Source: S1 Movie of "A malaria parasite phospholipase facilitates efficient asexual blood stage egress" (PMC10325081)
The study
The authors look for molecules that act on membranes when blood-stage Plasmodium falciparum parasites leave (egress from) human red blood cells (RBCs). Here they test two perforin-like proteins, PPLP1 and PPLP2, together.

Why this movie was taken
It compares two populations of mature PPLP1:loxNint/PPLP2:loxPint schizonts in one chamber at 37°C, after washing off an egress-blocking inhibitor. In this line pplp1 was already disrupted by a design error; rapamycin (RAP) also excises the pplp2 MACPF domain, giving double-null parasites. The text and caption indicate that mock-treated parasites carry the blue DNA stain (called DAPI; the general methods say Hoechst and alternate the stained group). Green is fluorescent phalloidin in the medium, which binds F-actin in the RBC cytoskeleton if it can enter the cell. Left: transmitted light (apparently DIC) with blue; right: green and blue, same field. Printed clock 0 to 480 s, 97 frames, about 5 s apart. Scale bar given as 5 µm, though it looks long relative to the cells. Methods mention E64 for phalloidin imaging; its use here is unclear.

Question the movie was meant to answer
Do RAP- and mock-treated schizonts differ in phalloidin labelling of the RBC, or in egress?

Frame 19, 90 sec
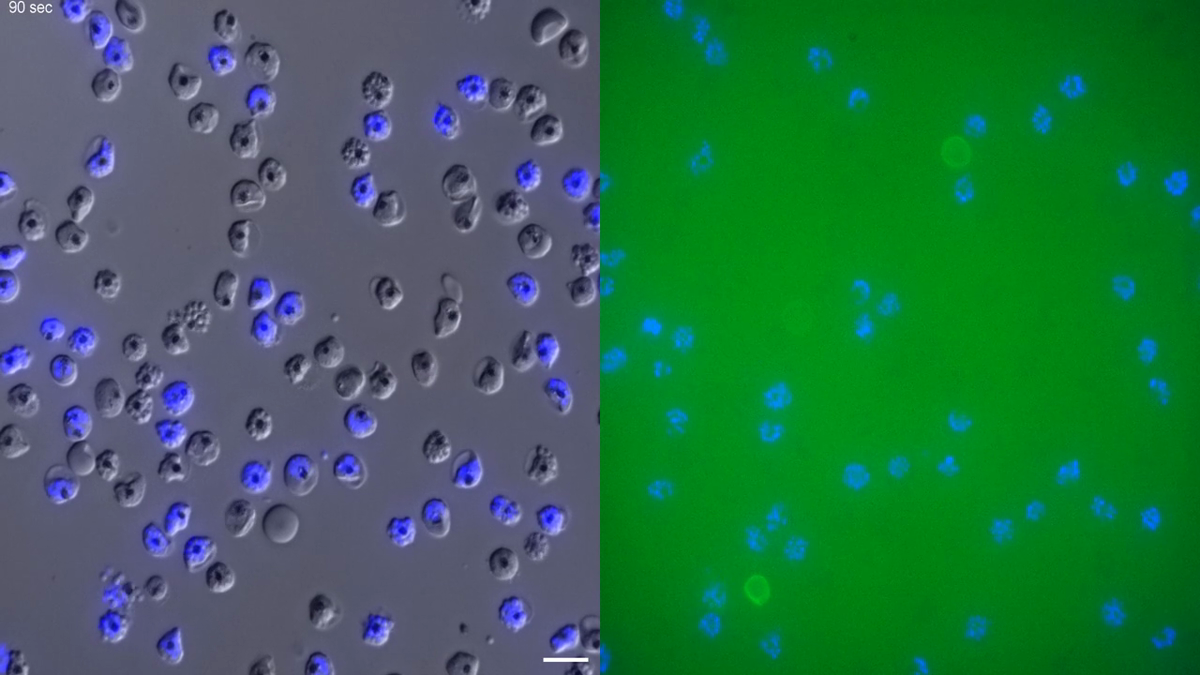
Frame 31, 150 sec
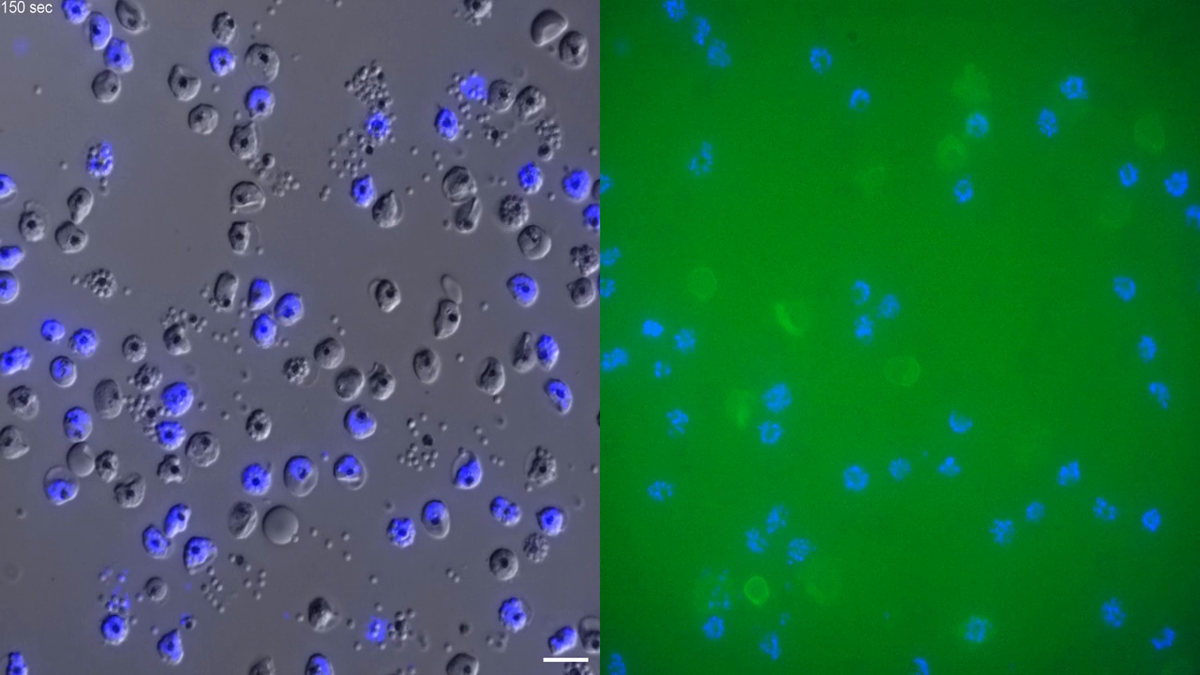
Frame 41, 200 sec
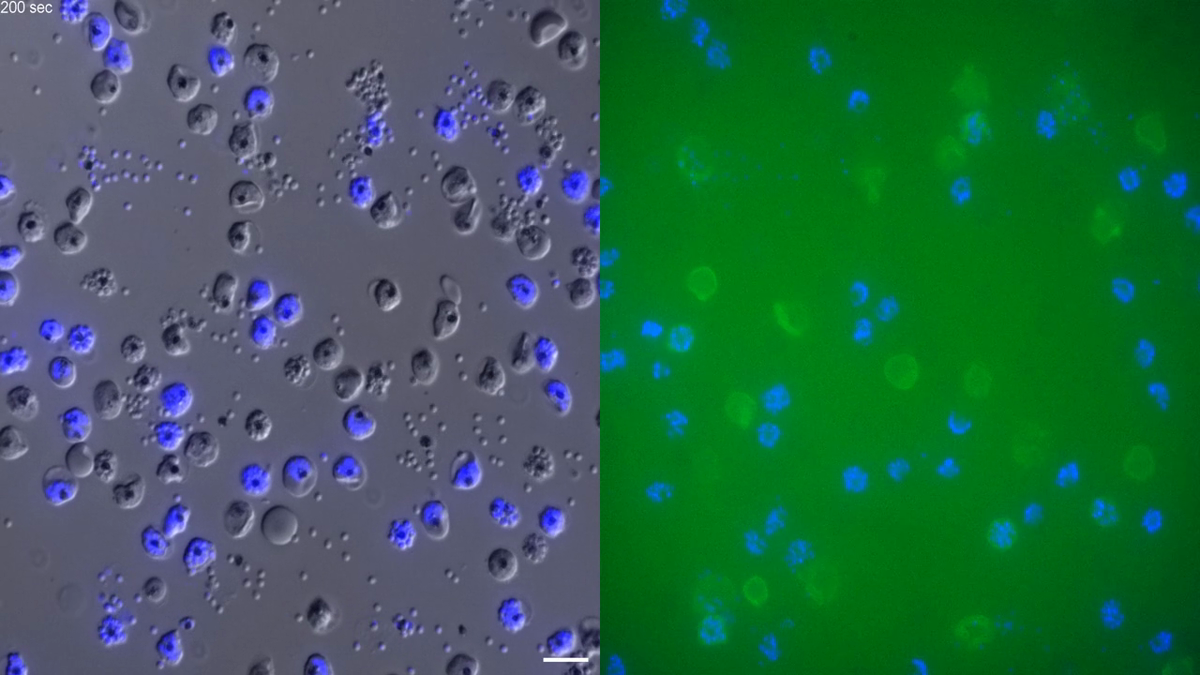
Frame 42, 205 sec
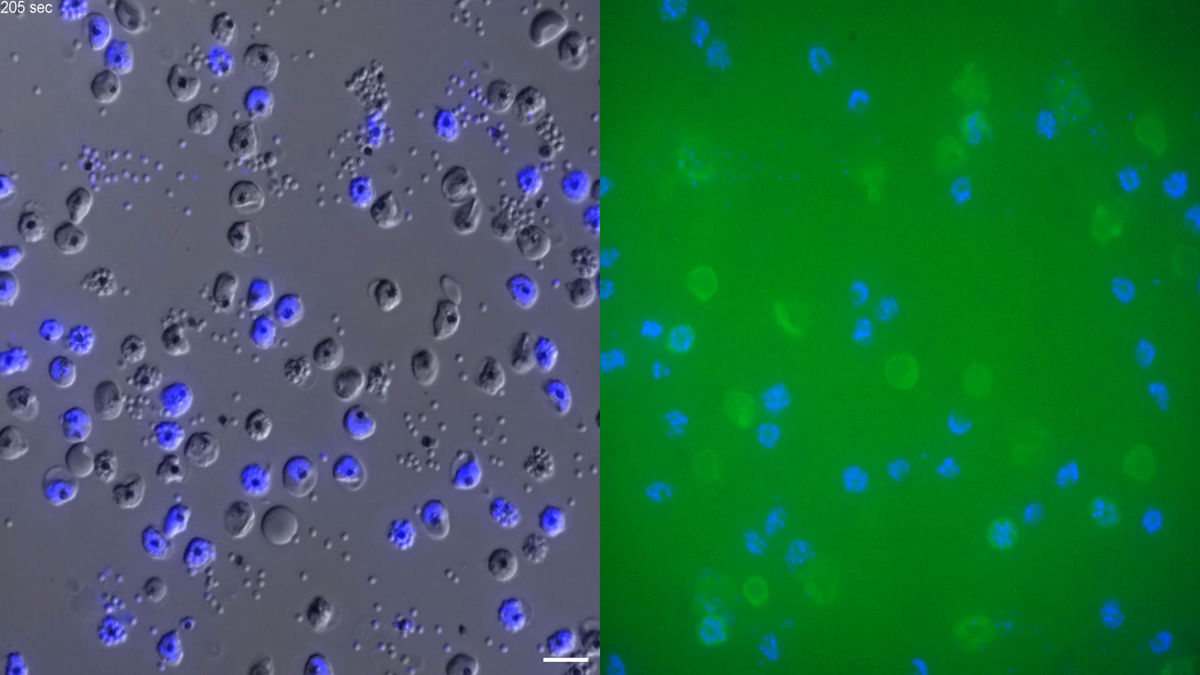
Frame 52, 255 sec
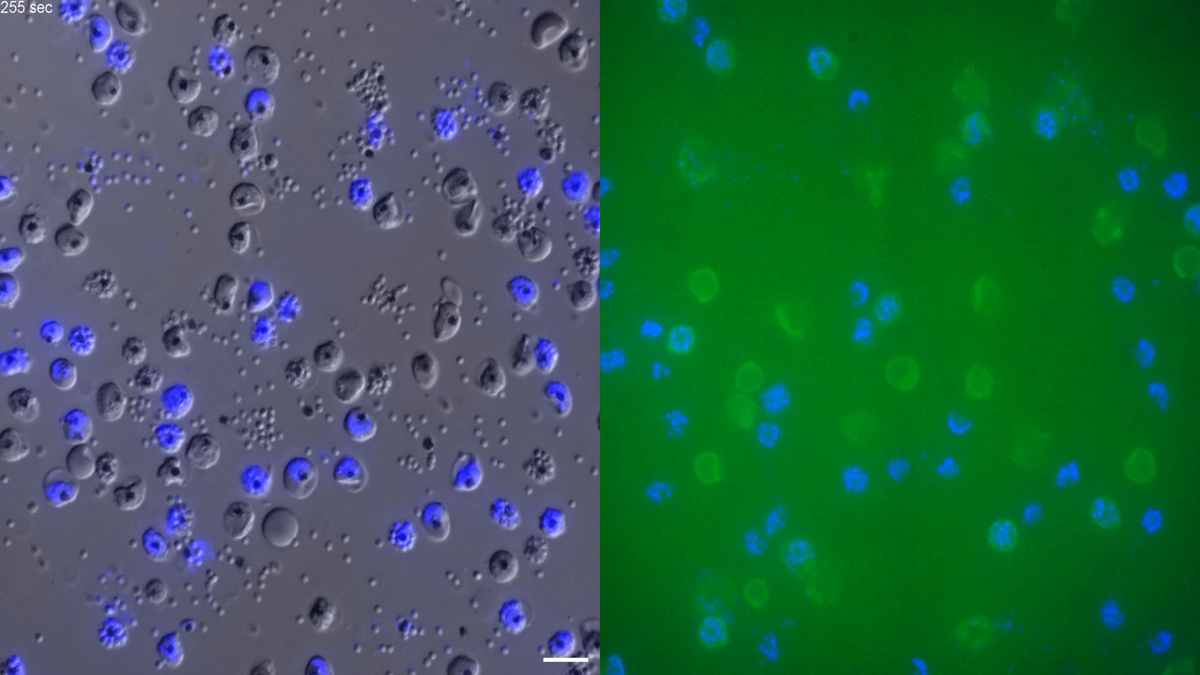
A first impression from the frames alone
Leaky hosts stop rupturing partway through the movie although new leaks continue. Frames: by the earlier tally, 13 of about 15 hosts labelled by 150 s ruptured, while none of about 23 first labelled after 250 s ruptured by 480 s, and no clear burst follows about 235 s. Loosening and phalloidin entry continue in both groups. Late cells have less follow-up, but those labelled at 250 to 300 s are watched for about 180 to 230 s, longer than the delay of most early bursters. Known: E64 lets hosts become leaky while blocking rupture. Inference: something that changes with time in the chamber disables skeleton failure without touching the leak step. Candidates are gradual protease inhibition if E64 was added, accumulated light dose, actin stabilised by phalloidin, or a cohort of later schizonts with weaker protease activity.

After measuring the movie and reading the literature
Leaky host cells stop bursting mid-movie
In this one movie all 11 malaria-infected red cells that began releasing before 150 seconds burst open, but none of the 23 that became leaky from 240 seconds did so while watched; a burst-blocking drug that acts gradually is the likeliest, untested, cause.

To leave a red cell, malaria parasites first make the host leaky, letting phalloidin label its actin skeleton, and then break that skeleton, a step that needs a cysteine-protease pathway. In S1 these two steps come apart with time.

The deciding tests could not be run: no S1 without E64, no second PPLP movie, no unexposed field. The cause is therefore inferred.

What is seen: of 57 labelled hosts scored, 11 of 11 with onset before 150 s burst, 7 of 23 at 150-239 s, and 0 of 23 from 240 s. Seventeen of the late ones were watched at least 100 s, against about 70 s or less from label to burst early on; the upper 95% bound for 0/17 is 16%. Stained and unstained cells both show it, so genotype is not the cause. Solidity and circularity of the green outline separate the two fates, and free-merozoite number flattens. 

What weakens it: the change is graded; area does not separate the fates, and edge sharpness and brightness drift with clock time. Three late hosts let a few merozoites out. If these count as ruptures and clumped early bursts as closed, the contrast shrinks to 7/11 against 3/17 (p=0.02). One unblinded reader scored.

The likeliest cause is E64 acting gradually. Methods place 50 uM E64 with phalloidin in poration imaging, without a described pre-incubation, and E64 blocks rupture but not leakage. S3, made by that protocol in the LCAT line, shows loosening but no scatter in 24 inspected events. S2, an egress movie of that line, still bursts to about 1000 s, so neither age nor chamber alone stops rupture there. Phalloidin is a weak rival, since 11 of 11 early hosts burst in it and published cultures rupture in it without E64. Light and schizont maturity remain possible in S1. Against E64: the S1 caption does not name it, and S3 shows no early burst phase.

The source says poration came 'just prior to egress' and neither text, Fig 1, Fig 5, S1 Fig nor the reviewer passages report the change. For 39 of 57 labelled hosts no rupture follows within the movie. The E64 block itself is known (PMC5500368); what is left is its apparent onset inside one field, useful as a caution about reading S1 as normal egress throughout.

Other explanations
Later or weaker schizonts leaving last (about 10%). For: maturity is fully confounded with clock time in one movie. Against: at least 11 of 14 late candidates in S2 burst, but that is another line. 

Accumulated light (about 10%). For: background falls 47%; S2 had no green channel. Against: S3 shows 0 scatter in 24 candidates, including the earliest (30-110 s), so the closed state does not need a high dose. This shows light is not needed in S3, not that it is harmless in S1. No unexposed field. 

Phalloidin stabilising actin (about 4%). Against: 11 of 11 hosts before 150 s burst in it; it reaches actin only after the leak; published schizonts in phalloidin without E64 rupture (PMC5500368). 

Chamber depletion (about 4%). Against: S2 bursts on in the chamber type described. 

Censoring or scoring (about 2%). Against: 0/17 with at least 100 s follow-up; the difference survives the worst scoring, but only at p=0.02. 

PPLP genotype: not the cause of the change, as both groups show it.

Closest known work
Nearest: PMC5500368 (opened by passages). Same lab, C2 release, phalloidin with or without 50 uM E64: with E64, porated schizonts do not rupture; without it they rupture and vesiculate. Same: leak separated from rupture. Differs: separate samples. Left as new: both outcomes in one field, with a graded change-over at 150-235 s of recording. 

PMC8167364 (opened by passages): loss of MSA180, or E64-d, blocks rupture despite poration. Differs: end states, no onset of block. 

PMC5612957 (opened by passages): heparin enters through the pores and blocks rupture; E-64 clusters are perforated too. Differs: other inhibitor, no timing of this kind. 

PMC3564835 (opened by passages): nothing on this point. PMC3117855 (not opened, abstract): E64d blocks rupture.

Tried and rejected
Blue spread to time bursts: rejected, blue is stale between frames 21, 41, 61 and 81. Uncorrected phalloidin onset: seven hosts corrected by eye. Circles in S2 as cumulative counts: rejected, static annotation. Edge gradient and brightness as independent rupture measures: rejected, they track clock time. S2 as a test between E64, light and phalloidin: rejected, no phalloidin channel and no E64 stated. S2 free-object count: rises overall but not steadily (120 then 85 then 131), so the inspected events are used instead. S2 and S3 event lists were not curated beyond the 14 and 24 inspected.

